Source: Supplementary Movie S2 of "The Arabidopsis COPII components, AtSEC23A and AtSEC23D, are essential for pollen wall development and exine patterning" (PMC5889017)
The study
SEC23 is a component of the COPII coat, which forms the vesicles that carry proteins and lipids from the endoplasmic reticulum (ER) to the Golgi. Arabidopsis has seven SEC23 homologs. The authors study two of them, AtSEC23A and AtSEC23D, using mutant plants, expression analysis and fluorescent fusion proteins.

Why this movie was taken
It is part of the work on where the proteins sit inside cells. Leaf epidermal cells of Nicotiana benthamiana transiently co-express, after Agrobacterium infiltration, AtSEC23D fused to G3GFP (green) and AtSEC24A fused to TagRFP (red), a marker for ER exit sites; both are driven by the nos promoter. Where green and red overlap, the merged image looks yellow to orange. It is a live confocal time-lapse in a single merged panel, 20 frames; the frame interval is not stated and no clock is printed. Scale bar 25 µm. A companion movie shows AtSEC23A with the same marker.

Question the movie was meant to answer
Where is the AtSEC23D signal in the cell, and how do its position and movement over time compare with those of the AtSEC24A marker?

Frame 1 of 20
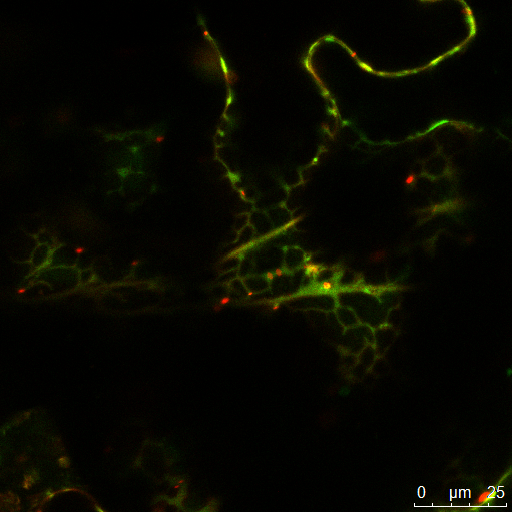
These leaf epidermal cells have their cytoplasm pressed by a large vacuole into a thin layer beneath the wall and into strands, with the ER spread through it. COPII assembles on the ER when SAR1-GTP recruits SEC23–SEC24 dimers: SEC24 selects cargo, SEC23 stimulates SAR1's GTPase, and SEC13–SEC31 forms the outer cage. In other work on plant epidermis, exit sites stay with Golgi stacks as these ride the cytoplasmic stream (PMC7322076). Both proteins also cycle through a cytosolic pool, so the movie asks whether SEC23D joins SEC24A at exit sites and moves with them.

At the start, the two proteins are distributed differently. SEC23D-G3GFP mainly fills an open polygonal network, thicker strands and the thin cell margins. The network is probably cortical ER plus surrounding cytoplasm; without an ER marker, membrane-bound and soluble protein cannot be separated. SEC24A-TagRFP shares this network more faintly but concentrates in compact bodies about 1–2 µm across, many on or beside its threads. Single exit sites in Arabidopsis measure 0.3–0.5 µm (PMC7322076), so each body is presumably a cluster, perhaps around a Golgi stack. A body in the broad strand contains both signals, and several others show almost no SEC23D. A neighbouring, mostly SEC24A pair is probably one moving body caught twice at half strength, since each frame appears to average two scans. Overlap is thus partial, and some may simply reflect SEC23D in the surrounding cytoplasm. A single frame cannot show whether they move together.

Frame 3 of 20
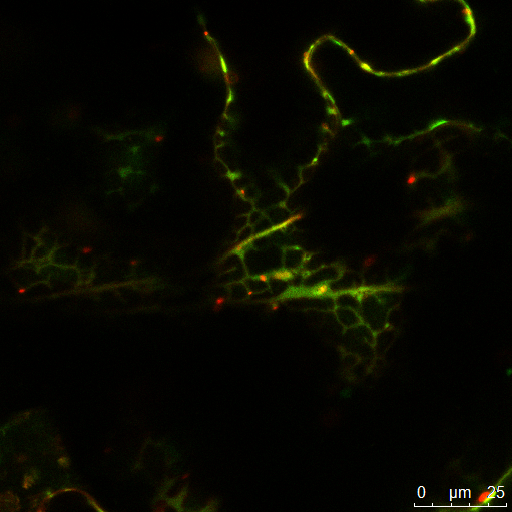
The cytoplasm is streaming and the ER is being rebuilt while some exit-site bodies travel and others stay put, probably through actin–myosin activity. A patch carrying both SEC23D and SEC24A moves about 8 µm along a thread, stretching on the way, toward the SEC24A-rich body. That body, which looked like a pair at frame 1, moves about 4 µm in the same direction and then nearly pauses as one full-strength spot. This fits a single body caught twice at first, with no clustering or fusion needed.

In the broad strand, the SEC23D-rich swelling shifts in the same direction, while the dual-labelled body inside it moves only 1–2 µm and keeps both signals. That persistence favours some SEC23D being on this body rather than merely in passing cytoplasm, though SEC23D is also bright all around it. A small SEC24A body nearby barely moves, perhaps because it is tethered, and several isolated ones still show little SEC23D. Around them, ER-like threads break and rejoin, opening some polygons.

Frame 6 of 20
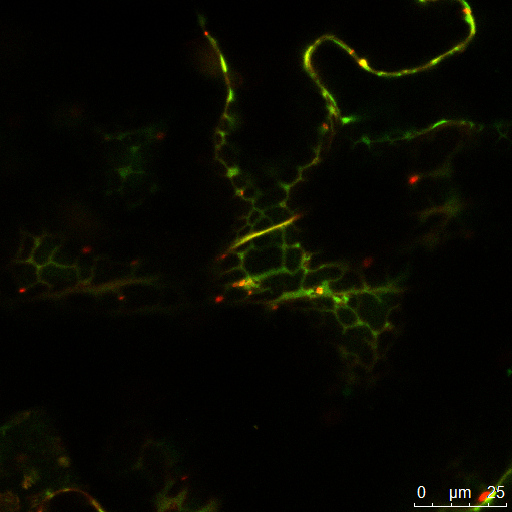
The exit-site cluster is now moving as a group. The dual-labelled patch first catches up with the nearly stationary SEC24A-rich body, then they travel on together about 5–6 µm, faster in the last step. SEC24A is drawn out into a short row with SEC23D mostly beside and behind it. The row's leading spot is only half strength, as a body moving during the frame would leave, so the number of bodies, and whether any fused, is uncertain. Shared travel fits SEC23D at exit sites, but SEC23D-bearing cytoplasm dragged along by streaming would look similar.

In the broad strand, SEC23D drains from the swelling and collects in knots nearby, while the embedded body shifts only about 1 µm and now looks more SEC24A-rich. This weakens the earlier inference from its persistence: some of its SEC23D signal probably came from surrounding cytoplasm. Conversely, a SEC23D-rich patch on the wavy cell margin gains SEC24A signal, by recruitment or by a body arriving.

A new ER-like thread closes a polygon, while several isolated SEC24A bodies barely move and still show little SEC23D.

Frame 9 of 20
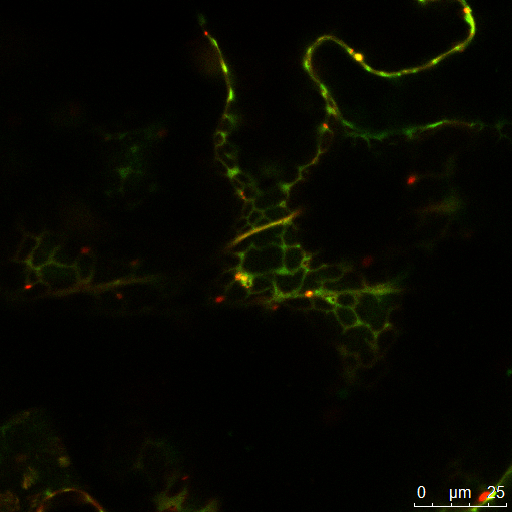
Exit-site bodies keep moving as the ER is remodelled around them, and two carry SEC23D with SEC24A. In the broad strand, the embedded body slides about 3 µm, slowly at first, while the surrounding SEC23D thins. It keeps SEC23D signal, now well above the strand around it, which partly restores the inference I weakened at frame 6: probably not all of it came from passing cytoplasm. The body on the wavy cell margin also stays compact and dual-labelled over about 2 µm, as expected if SEC23D resides at exit sites.

A body on the margin at the network's neck hardly moves, yet its SEC24A signal grows by about half in this interval, with little more SEC23D. SEC24A may be accumulating in place, although focus could contribute.

The travelling cluster has nearly halted and drawn together, SEC24A and SEC23D still on partly different sides. An isolated SEC24A body jumps about 2 µm in the last step with little SEC23D, so motion does not require strong SEC23D signal.

The swollen strand gives way to thinner threads and new polygons, probably by ER stretching and fusion. A SEC23D-rich strand now reaches the cell margin, having extended or come into focus.

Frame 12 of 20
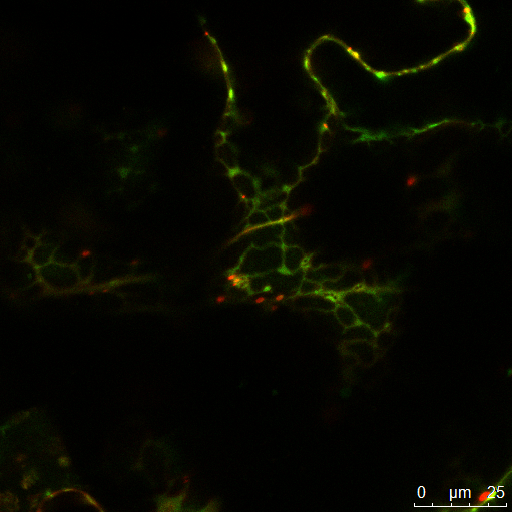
The body embedded in the broad strand now pulls away. It barely moves, slides about 3 µm, then appears at two places about 4 and 10 µm farther along. Each image is half strength, so one body probably ran while the frame was recorded, rather than splitting. Its SEC23D falls as the strand around it thins, staying about twice the nearby strand until frame 11, then nearly disappears at the outer position. Ambient SEC23D therefore explains part of the dual label at frame 9; the rest was shed or left behind as the body quit the SEC23D-rich network.

The cluster separates similarly: SEC24A bodies advance about 2 µm, with a SEC23D-bearing fine mesh, probably ER, beside and behind them. Conversely, a strand junction collapses into a compact SEC23D knot with almost no SEC24A, and another SEC23D-rich patch brightens on the wavy margin. SEC23D thus also gathers without the marker, whether on ER or in pooled cytoplasm.

The dual-labelled margin body persists beside a SEC24A-rich neighbour. At the neck, the fixed body has stopped gaining SEC24A but now shows about 30% more SEC23D. This order favours recruitment or a growing SEC23D knot over a simple focus change, so co-residence at some exit sites remains plausible.

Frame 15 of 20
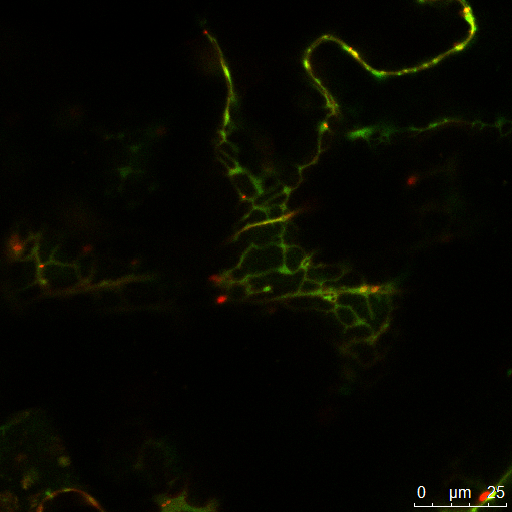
Exit-site bodies now move quickly relative to the ER, and their SEC23D changes with where they are. A nearly SEC24A-only body beside the broad strand, probably the previously isolated faint one, drops about 4 µm onto the SEC23D-rich strand. It looks double at frames 13 and 15 because it moves during each frame. At frame 15 its two positions lie about 3 µm apart and both carry a SEC23D peak, so SEC23D probably moves with it. A SEC23D knot already lay near the second position and may add signal there, but could not explain both; recruitment, or a sleeve of ER carried along, could.

The body that left the strand shows the reverse: it runs roughly 10 µm with little SEC23D and reaches a stationary body, after which one brighter spot remains. SEC24A in the travelling cluster also moves on about 5 µm, blurring out of focus, while its SEC23D-bearing mesh thins into ER-like threads. Shared travel thus seems to hold only while a body stays within the network.

The dual-labelled body on the wavy margin persists, and the fixed body at the neck gains about another quarter in SEC23D at steady SEC24A. SEC23D knots without SEC24A stay put, so overlap remains partial.

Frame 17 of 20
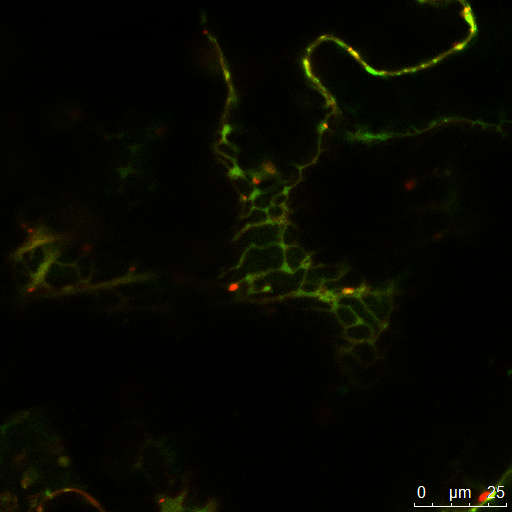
A fresh stream of cytoplasm seems to sweep through the outlying patch of network. SEC24A spots crowd there within one step inside a cloud carrying both proteins, some at half strength because they move, then lie at its edges as the cloud resolves into thick strands, probably bundled ER and streaming cytoplasm. Those strands keep diffuse signal from both proteins, so not all overlap reflects exit sites.

In the broad strand, the dual-labelled body slides about 4 µm and then nearly stops, now as a single spot. Its SEC23D peak travels with it and stays well above the strand nearby, which favours co-residence more strongly than persistence alone. By contrast, a bright SEC24A body moves about 4 µm to the network's edge, looks double only while moving, and gains just a little SEC23D. Stopping beside SEC23D-bearing threads does not by itself produce strong dual label.

At the upper neck, two SEC24A-rich bodies come into view, one still blurred, probably rising into focus from deeper cytoplasm; they carry little SEC23D at first. A mixed strand below them thins into polygons, while SEC23D gathers into marker-poor knots nearby.

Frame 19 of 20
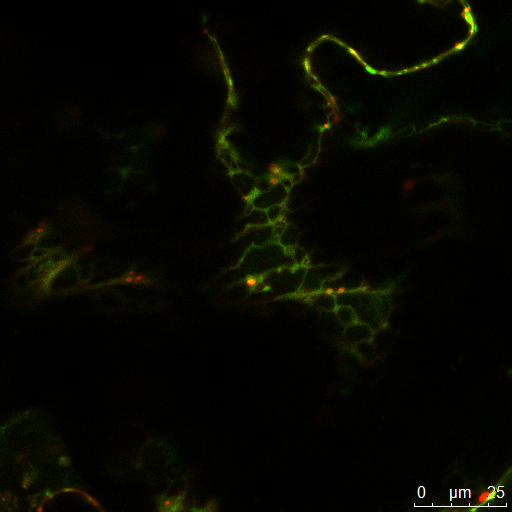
Exit-site bodies keep moving, and the SEC24A body at the network's edge continues inward. It looks double and dimmer at first because it moves during the frame, then sits about 5 µm farther into the network as one body with clear SEC23D. Its SEC23D rises step by step along the way to well above the nearby threads. Local recruitment or a close wrapping of SEC23D-rich ER would both do this; overlap with evenly labelled threads would not.

In the broad strand, the dual-labelled body barely moves, then appears at two half-strength positions about 3 µm apart. It has probably moved rather than split, and SEC23D peaks with SEC24A at both positions, so the two travel together.

At the upper neck, the newly arrived SEC24A bodies sharpen and shift together, gaining SEC23D as they settle against the network. By contrast, three SEC24A spots gather on the outlying strand with little SEC23D, while a SEC23D knot near the edge body stays marker-poor. Higher up, SEC23D knots loosen into mesh and small polygons open into a larger one, so these knots are probably transient pools of ER or cytoplasm.

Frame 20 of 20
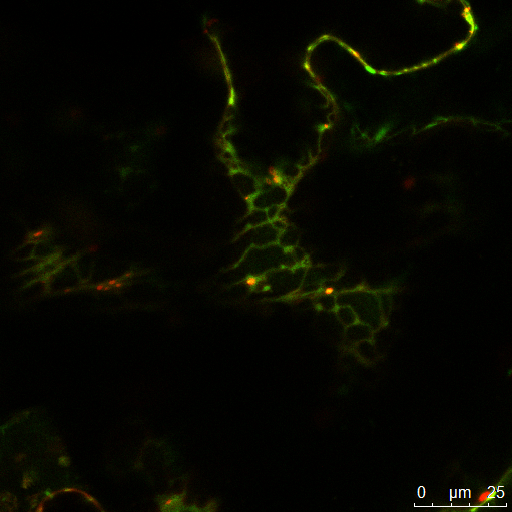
The exit-site bodies are still redistributing along strands in the last interval. On the outlying strand, the three clustered SEC24A spots give way to a loose row of about five, centred roughly 6 µm nearer the patch of network. The group has probably been carried along by actin–myosin or streaming; several spots are half strength, so there are probably fewer bodies than spots. They still show little SEC23D, despite diffuse SEC23D in the strand.

In the broad strand, the dual-labelled body is one full-strength spot at the farther of its two frame 19 positions, as expected of a single body that moved and then paused. The body at the network's edge hardly moves and stays dual-labelled, beside a marker-poor SEC23D knot. At the upper neck, one of the recently arrived SEC24A bodies now carries strong SEC23D where it touches the network, and SEC23D also pools into a new bright patch on the opposite cell margin.

Overall, SEC23D mostly follows ER-like network and cytoplasm. SEC24A bodies inside that network can carry a SEC23D peak that moves with them, while those outside it show little. Co-residence at some exit sites is well supported, though binding to the coat itself is unproven.

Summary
COPII coat proteins cycle between the cytosol and ER exit sites, where SEC23–SEC24 dimers help load and form vesicles. In these epidermal cells, SEC23D-G3GFP mainly fills a polygonal network, probably cortical ER with surrounding cytoplasm, while SEC24A-TagRFP shares it faintly and concentrates in 1–2 µm bodies, presumably clusters of exit sites (frame 1). No clock is given, so times are frame numbers and speeds are unknown. Each frame appears to average two scans, so a body that moves shows as two half-strength images; apparent pairs and splits are mostly this.

By frame 6 a mixed cluster had travelled along the network and SEC23D was draining from the broad strand. By frame 12 the body embedded there had left and lost most of its SEC23D signal. Between frames 12 and 15 it ran about 10 µm outside the network, while another SEC24A body joined the SEC23D-rich strand and became dual-labelled. A mixed strand crossing the network gave way to polygons by frame 17, as streaming apparently swept the outlying patch. By frame 20 bodies entering the network's edge and upper neck had gained SEC23D, and SEC24A spots lined the outlying strand. Actin–myosin probably drove this movement: latrunculin immobilises Golgi bodies in tobacco leaf epidermis (PMC9585722), but it was not tested here.

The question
The movie answers in good part. SEC23D lies mainly in ER-like network, strands and cell margins, and overlaps only some SEC24A bodies (frames 1 and 20). Movement is shared inside the network: the strand body carries a SEC23D peak within about 0.3 µm of its SEC24A peak for about 12 µm (frames 15–20), well above the strand nearby, and both proteins appear at each of its two positions at frame 19. That match also argues against a delay between channels. Elsewhere they part: a body leaving the strand loses SEC23D (frames 11–13), bodies outside the network carry little, and SEC23D knots contain little marker (frames 12–19). Bodies entering the network gain SEC23D (frames 13–15 and 16–20). Passive overlap with evenly labelled threads does not explain these moving peaks, but ER wrapped around a body could; without ER, cytosolic or Golgi markers, coat binding is unproven. Some faint network signal in the SEC24A channel could be GFP bleed-through.

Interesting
1. SEC23D gathers into marker-poor knots, some of which later loosen into mesh (frames 12–19). They could be ER sheets, pooled cytoplasm or coat lacking SEC24A. I am confident they exist but unsure what they are. ER-lumen and cytosolic markers, SEC13 and other SEC24 isoforms would discriminate.

2. SEC24A bodies seem to lose SEC23D on leaving the network and gain it on entering (frames 11–13, 13–15 and 16–20). SEC23D might bind only where a body contacts ER, or an ER sleeve might come and go; bodies that stay SEC24A-only might use another SEC23, be overexpression aggregates or, where very bright and isolated, be plastid autofluorescence. Confidence is moderate for the pattern and low for the cause. ER and Golgi markers with SEC23A and SAR1, expression titration, single-scan imaging and untransformed cells would test this.

3. A nearly stationary body at the network's neck gains about 2.6-fold in SEC24A signal over frames 1–9, then about 60% more SEC23D over frames 9–15 at steady SEC24A. Sequential accumulation at an anchored exit site is one reading; a SEC23D knot growing beside it is another, since the two peaks lie slightly apart. A simple focus change should raise both together. Confidence is moderate for the order. Another dual-labelled body on the wavy margin drifts about 3 µm between frames 6 and 12 and then stays. Faster imaging with a contact-site marker, photobleaching to measure exchange, and latrunculin to separate tethering from actin-driven motion would help.

